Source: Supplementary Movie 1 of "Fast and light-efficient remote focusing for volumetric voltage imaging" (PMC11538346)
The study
The authors build a light-sheet microscope with a remote focusing design that uses a tiny retroreflector to refocus the image quickly, and test it by imaging membrane voltage in volumes of zebrafish nervous tissue.

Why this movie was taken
It is a sample of the spinal cord recordings. The 4 dpf larva, Tg(HuC:Gal4; UAS:Voltron2-ST), expresses the voltage indicator Voltron2 in neurons, labelled with a Janelia Fluor dye. It was paralysed with α-bungarotoxin, embedded in agarose and bathed in PTZ to raise overall activity; no stimulus is described. The eight strips are eight planes through one volume (about 390 × 46 × 50 µm, about 4 segments); which end is dorsal is not stated. Gray: average fluorescence over the whole recording, so it does not change. Colour: footprints of selected neurons, modulated by their z-scored ΔF/F (bar -5 to 14 σ, contrast adjusted); whether the indicator's sign was inverted is not stated. 500 volumes/s, 2 ms per frame, clock 0 to 0.998 s. Scale bar 20 µm.

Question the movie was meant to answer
What voltage signals can be seen in neurons across the imaged volume, and where and when do they change?

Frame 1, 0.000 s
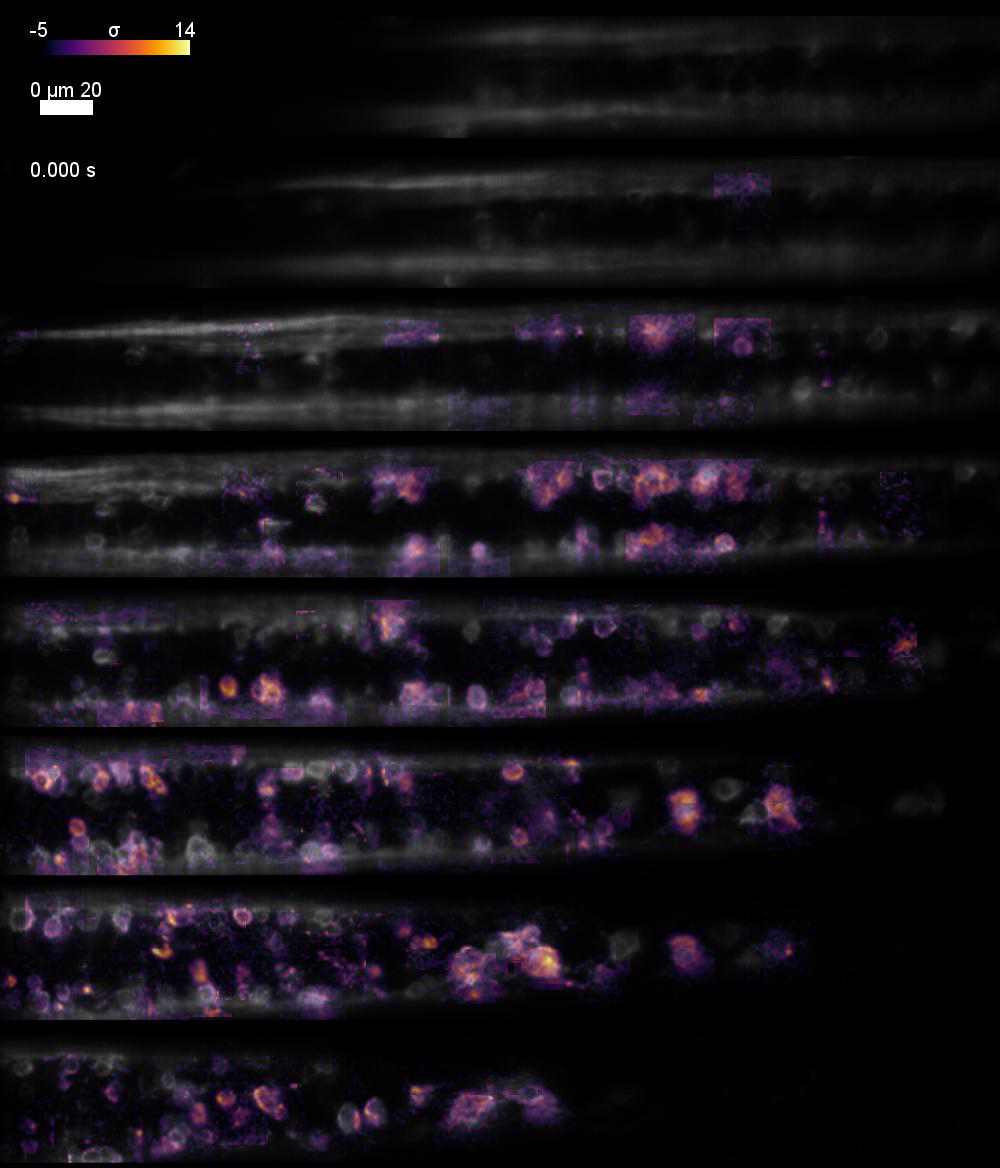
The larval spinal cord holds motor neurons and interneurons on either side of the midline, with axon tracts running lengthwise. In other zebrafish work, local excitation drives each side while crossed, mainly glycinergic inhibition makes the sides alternate in swimming. PTZ blocks GABA-A receptors and should raise overall activity, but it should largely spare that alternation: another GABA-A blocker, bicuculline, left the tail-beat rhythm of 3 and 5 dpf larvae unchanged (PMC7029186). α-Bungarotoxin blocks the muscle's acetylcholine receptors, so motor output cannot move the body.

Voltron2-ST sits mainly in the membrane of the cell body, which is why many neurons appear as rings. The first planes of the series show mostly paired fibre bands; later ones hold crowded somata flanking a darker middle, plus a few large cells near the midline. Those could be Rohon-Beard sensory neurons if that side is dorsal, but this is a guess. Voltron2 normally dims on depolarisation, and with the sign unstated I will call changes "signal". At 2 ms per volume, the recording can probably catch spikes as well as slower shared depolarisations.

At time zero the neurons are not uniform: most selected cells show weak to moderate signal, while two neighbours in the fifth plane and a large cell in the seventh are stronger. Footprint weighting may contribute, and one frame cannot separate spikes from sustained depolarisation or noise.

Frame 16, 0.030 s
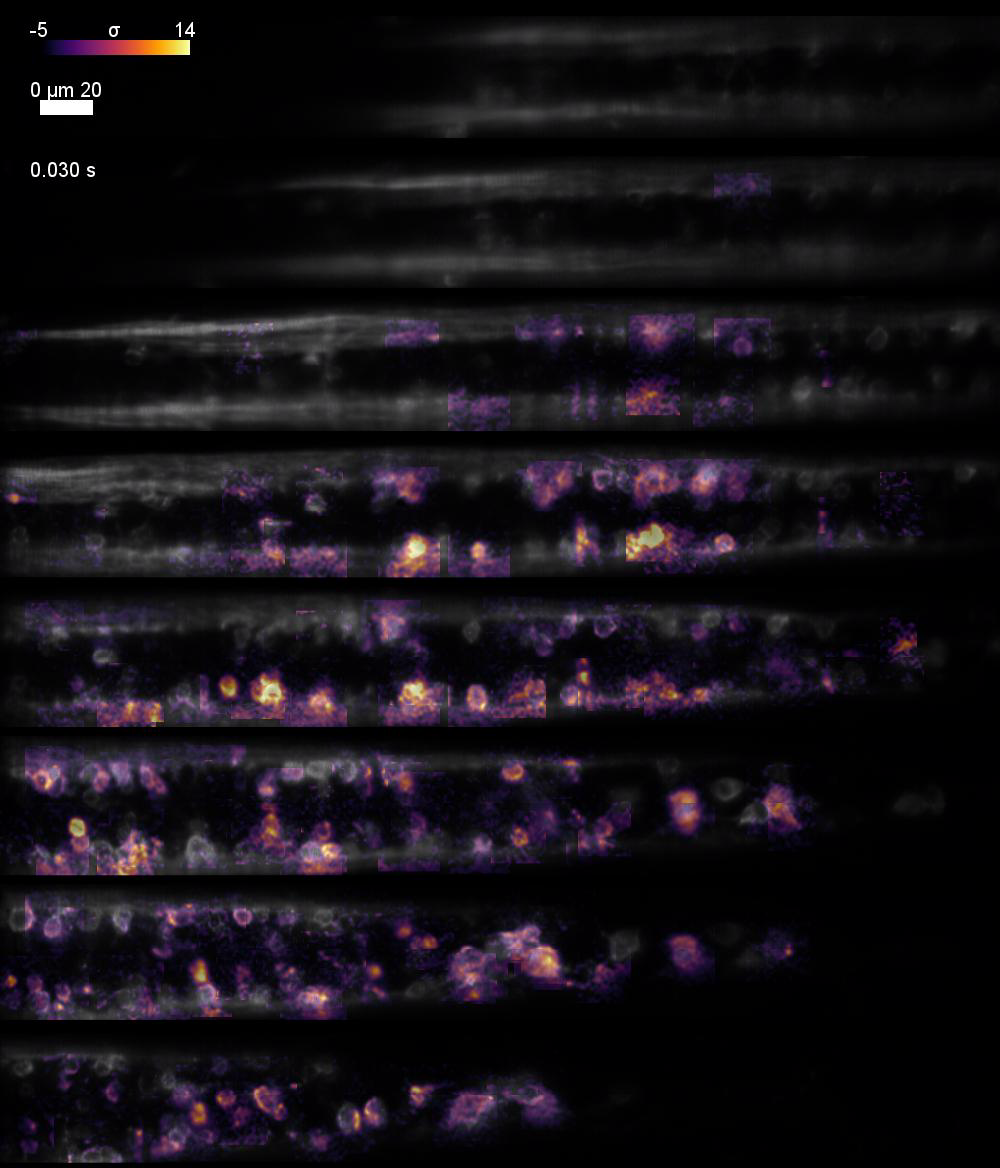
Neurons on one side of the cord have become active together. Between about 0.024 and 0.030 s, signal rises sharply in many of that side's cells along much of the imaged length, from the third plane to the seventh. One fourth-plane cell starts climbing a few milliseconds earlier. The opposite side does not join in, and a few of its cells, including one in the fifth plane, dim slightly.

So many cells changing together within milliseconds, on one side only, points to shared synaptic drive, probably a depolarisation like the one that starts a half-cycle of swimming, with spikes perhaps on top in the brightest cells. This suggests that brighter means depolarised in this display. The dimming could be crossed inhibition that PTZ has not abolished, but it is small. I cannot make out a wave from head to tail.

The large cells near the midline barely change, so their strong signal at time zero was probably a steady level or footprint weighting, and they seem to lie outside this drive.

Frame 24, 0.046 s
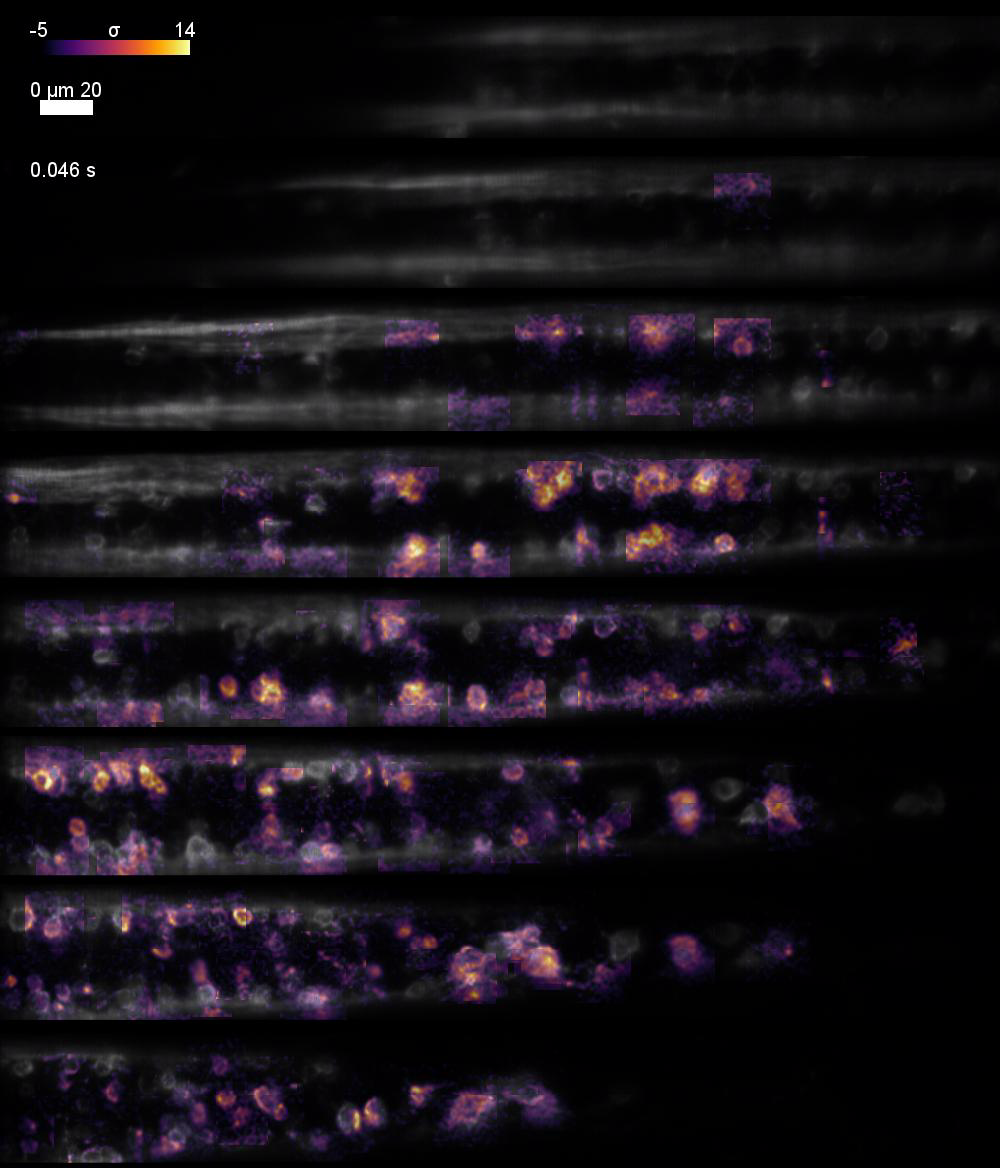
The drive has switched sides. The first side's cells peak at about 0.032 s, then repolarise gradually. From about 0.040 s the opposite side begins to depolarise, rising steeply by 0.044-0.046 s in fourth- and sixth-plane cells, with weaker signal in the fifth and a cell or two in the seventh. The roughly 16-20 ms between the two rises would give a full cycle of about 35-40 ms, within the range of larval swimming, so this is probably fictive swimming with the muscle silenced.

The handover is not all-or-none: several fourth- and fifth-plane cells on the first side stay bright while its sixth-plane cells have largely faded, perhaps because they repolarise more slowly or receive longer drive.

The dimming of the silent side while its opposite is active, and the clean switch that follows, fit crossed glycinergic inhibition that PTZ leaves working. The large cells near the midline again hardly change, so they follow neither side.

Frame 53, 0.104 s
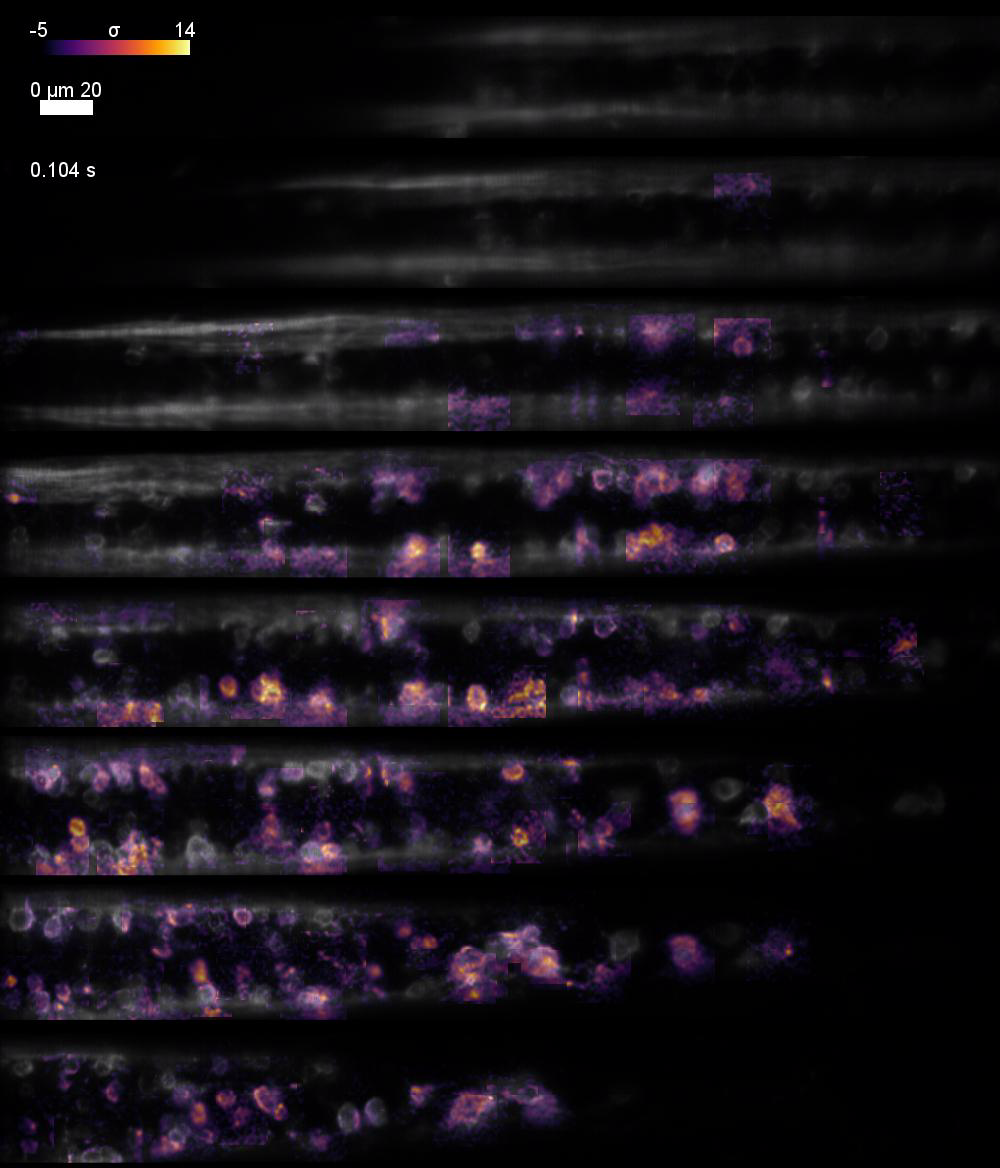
The spinal circuit has settled into sustained left-right alternation, which strengthens the fictive swimming reading. The second side peaks at about 0.054 s and is largely repolarised by 0.066 s, when the first side is rising. The first side peaks at about 0.072 s, the second at 0.086 s, and the first again at 0.100 s, so now it is just past its peak. Each side thus returns every 28-40 ms, roughly 30 Hz.

Largely the same cells return each cycle, as expected if excitatory interneurons, probably V2a, drive each side while crossed glycinergic inhibition silences the other. Crossed glycinergic coupling is supported by other work, in which strychnine disrupts side-to-side coordination of larval fictive swimming (PMC4183566). Recruitment still varies: the first side's opening burst is stronger in most of its cells than the cycles that follow.

A second-side sixth-plane cell instead gains signal slowly across both cycles, so not every neuron on a side follows the shared rhythm. The large sixth- and seventh-plane midline cells stay steady, while an eighth-plane pair has faded over tens of milliseconds, also too slowly to belong to the swim cycle.

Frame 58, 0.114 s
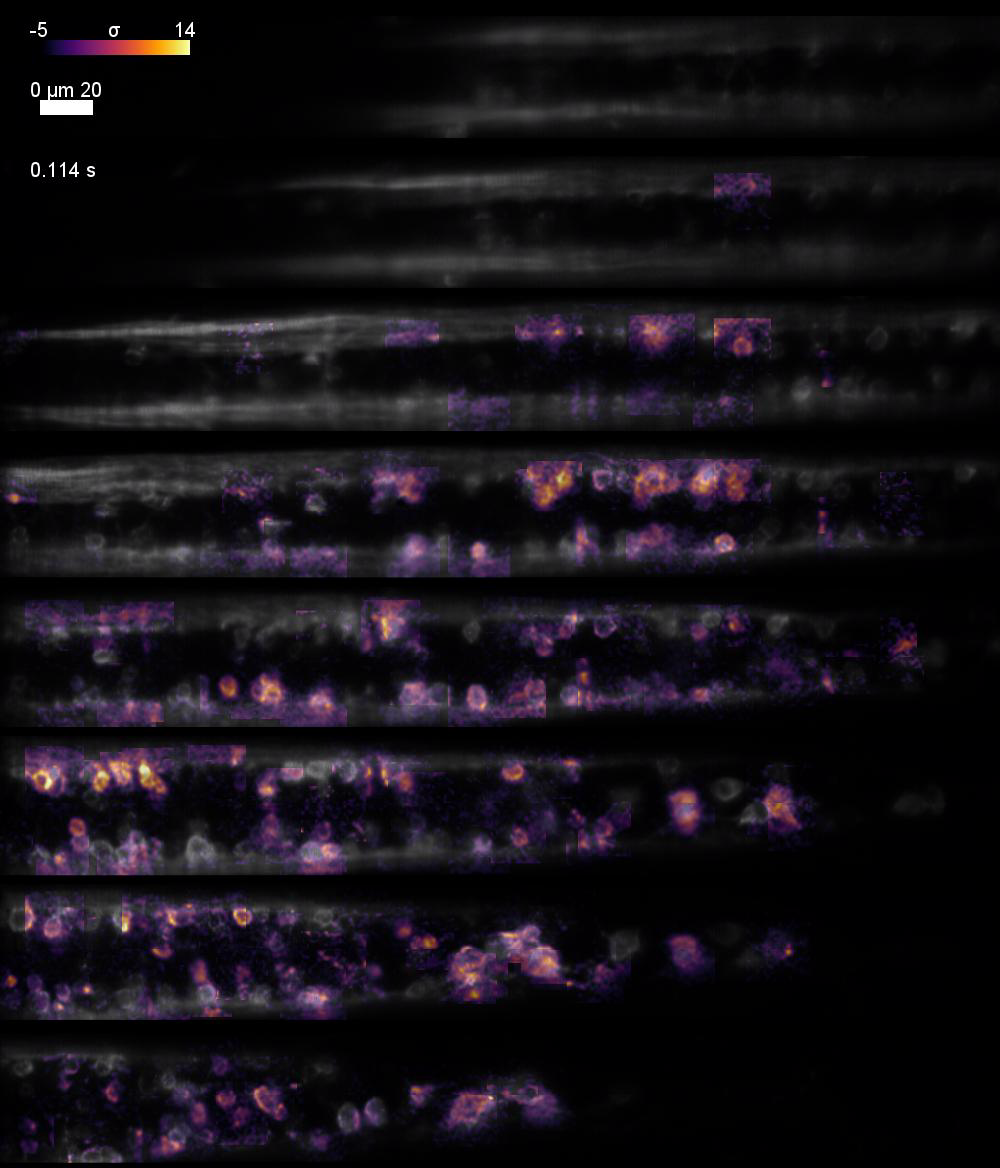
The cord has handed the drive back to the second side, about 30 ms after that side's last strong phase, so the rhythm is holding. The first side begins to repolarise by 0.106-0.108 s, and the second side's sixth-plane cells start to rise at about 0.108-0.110 s, then climb steadily to near their strongest now. The brief overlap suggests a graded handover, probably crossed inhibition waning as excitation builds.

The second side's fourth-plane group, further along the cord, rises most clearly at 0.112-0.114 s, slightly later than the sixth-plane cells. Fifth-plane cells near the sixth-plane group's end of the cord also rise 1-2 ms before fifth-plane cells further along, so depth alone does not explain the order. A wave travelling along the cord would, but one cycle and a few cells cannot exclude a difference between cell types. In the seventh plane the second side joins again, mostly more weakly than in its first cycle.

Two first-side fifth-plane cells stay bright while most neighbours fade, which supports slower repolarisation or longer input in some cells. The large midline cells again stay steady.

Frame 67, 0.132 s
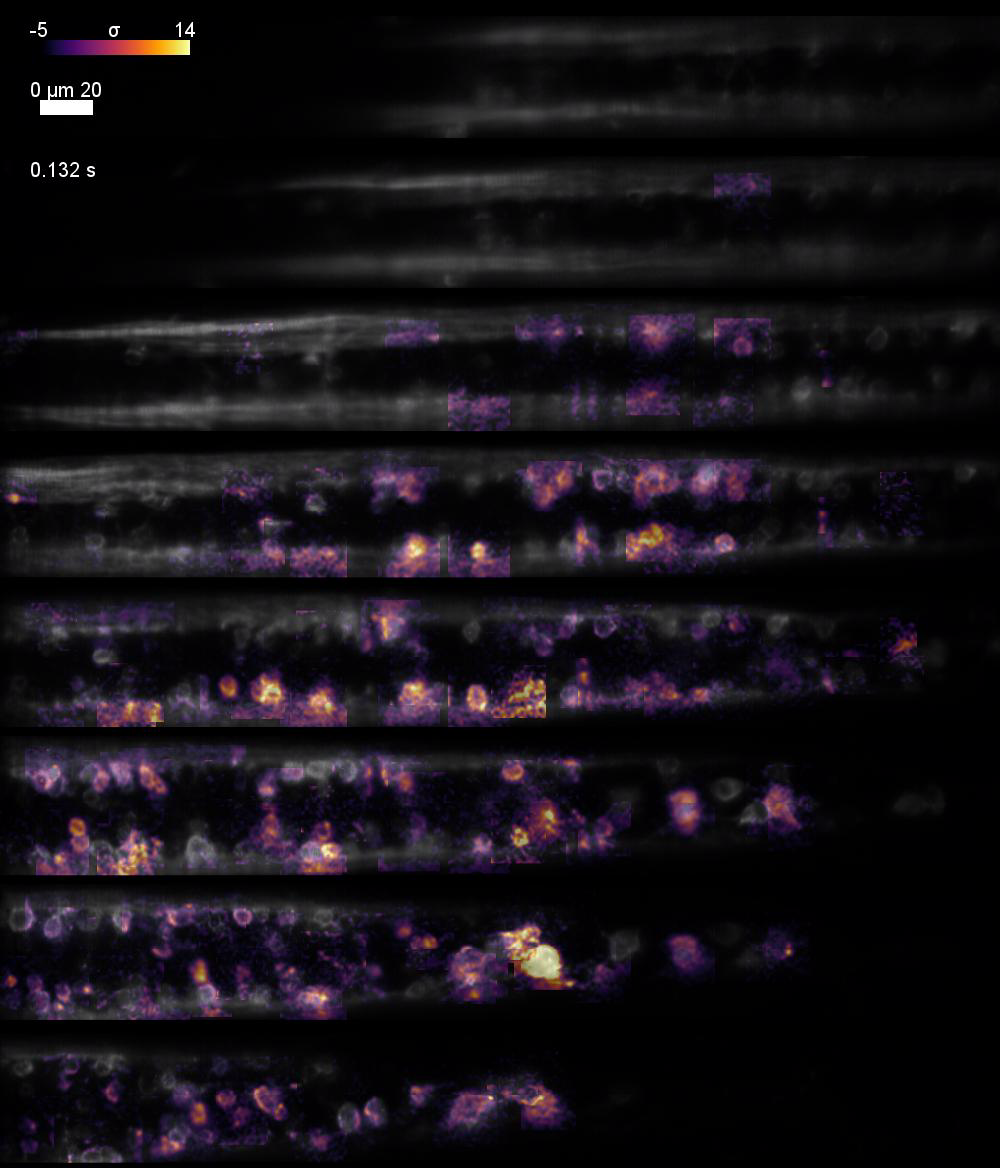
The first side has taken the drive back, peaking about 32 ms after its last peak at 0.100 s, so the rhythm of roughly 30 Hz holds. The second side peaks at about 0.116 s and repolarises from 0.120 s, while first-side fourth- and fifth-plane cells begin rising at about 0.124-0.128 s. By 0.132 s depolarisation spans much of that side, including sixth-plane cells that were still weak at 0.128 s, so recruitment is again staggered.

The new event is in one large cell near the midline in the seventh plane, which jumps from its resting level to saturated signal within one volume, between 0.130 and 0.132 s. A rise within 2 ms suggests an action potential, and because it goes up, it also supports reading brighter as depolarised. Weaker signal at the same site in the sixth and eighth planes jumps in the same volume and so probably comes from the same large cell. The other large cells stay steady. Coincidence with the first side's burst hints at shared drive, but a spontaneous spike, perhaps in a Rohon-Beard neuron, is equally possible.

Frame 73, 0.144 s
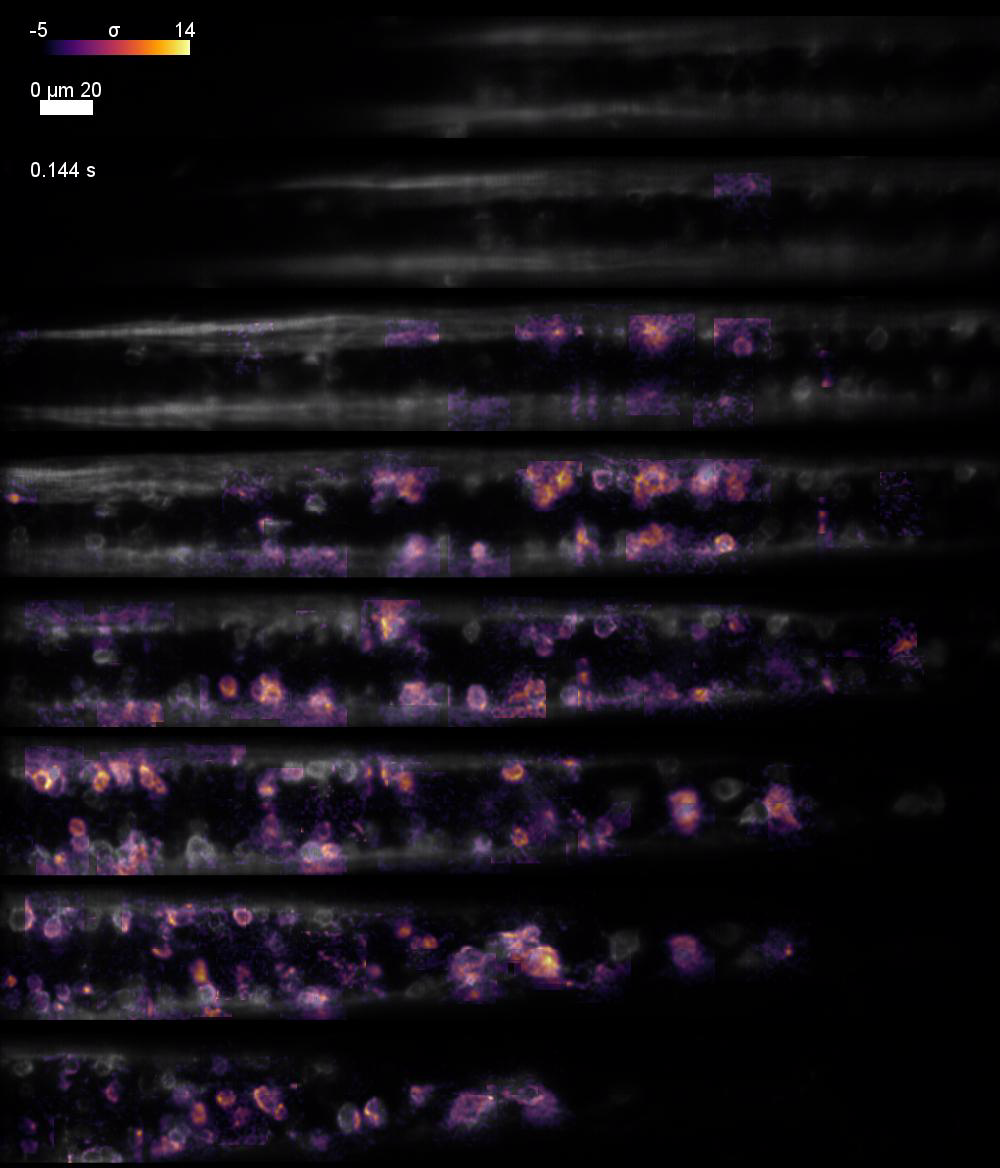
The large midline cell in the seventh plane has fired and largely recovered, which strengthens the spike reading. Its signal stays near saturation at 0.134 s, drops sharply by 0.136 s and is moderate from about 0.138 s. An abrupt rise and a fall over several milliseconds fit a single action potential better than the slower synaptic waves around it. The sixth- and eighth-plane signals at that site fade with it, so they probably came from the same large cell. It does not fire again as the drive changes sides, but one spike cannot show whether it is tied to swimming.

Meanwhile the first side repolarises from about 0.134 s, and the second side depolarises from about 0.140-0.142 s. By 0.144 s its sixth- and fourth-plane cells are strong and still climbing, about 28 ms after its last peak, so the rhythm holds. The sixth-plane cells near one end reach half their rise at about 0.142 s and the mid-cord fourth-plane group at about 0.145 s. This repeats the order at 0.114 s, as a wave along the cord or a fixed difference between cell types would.

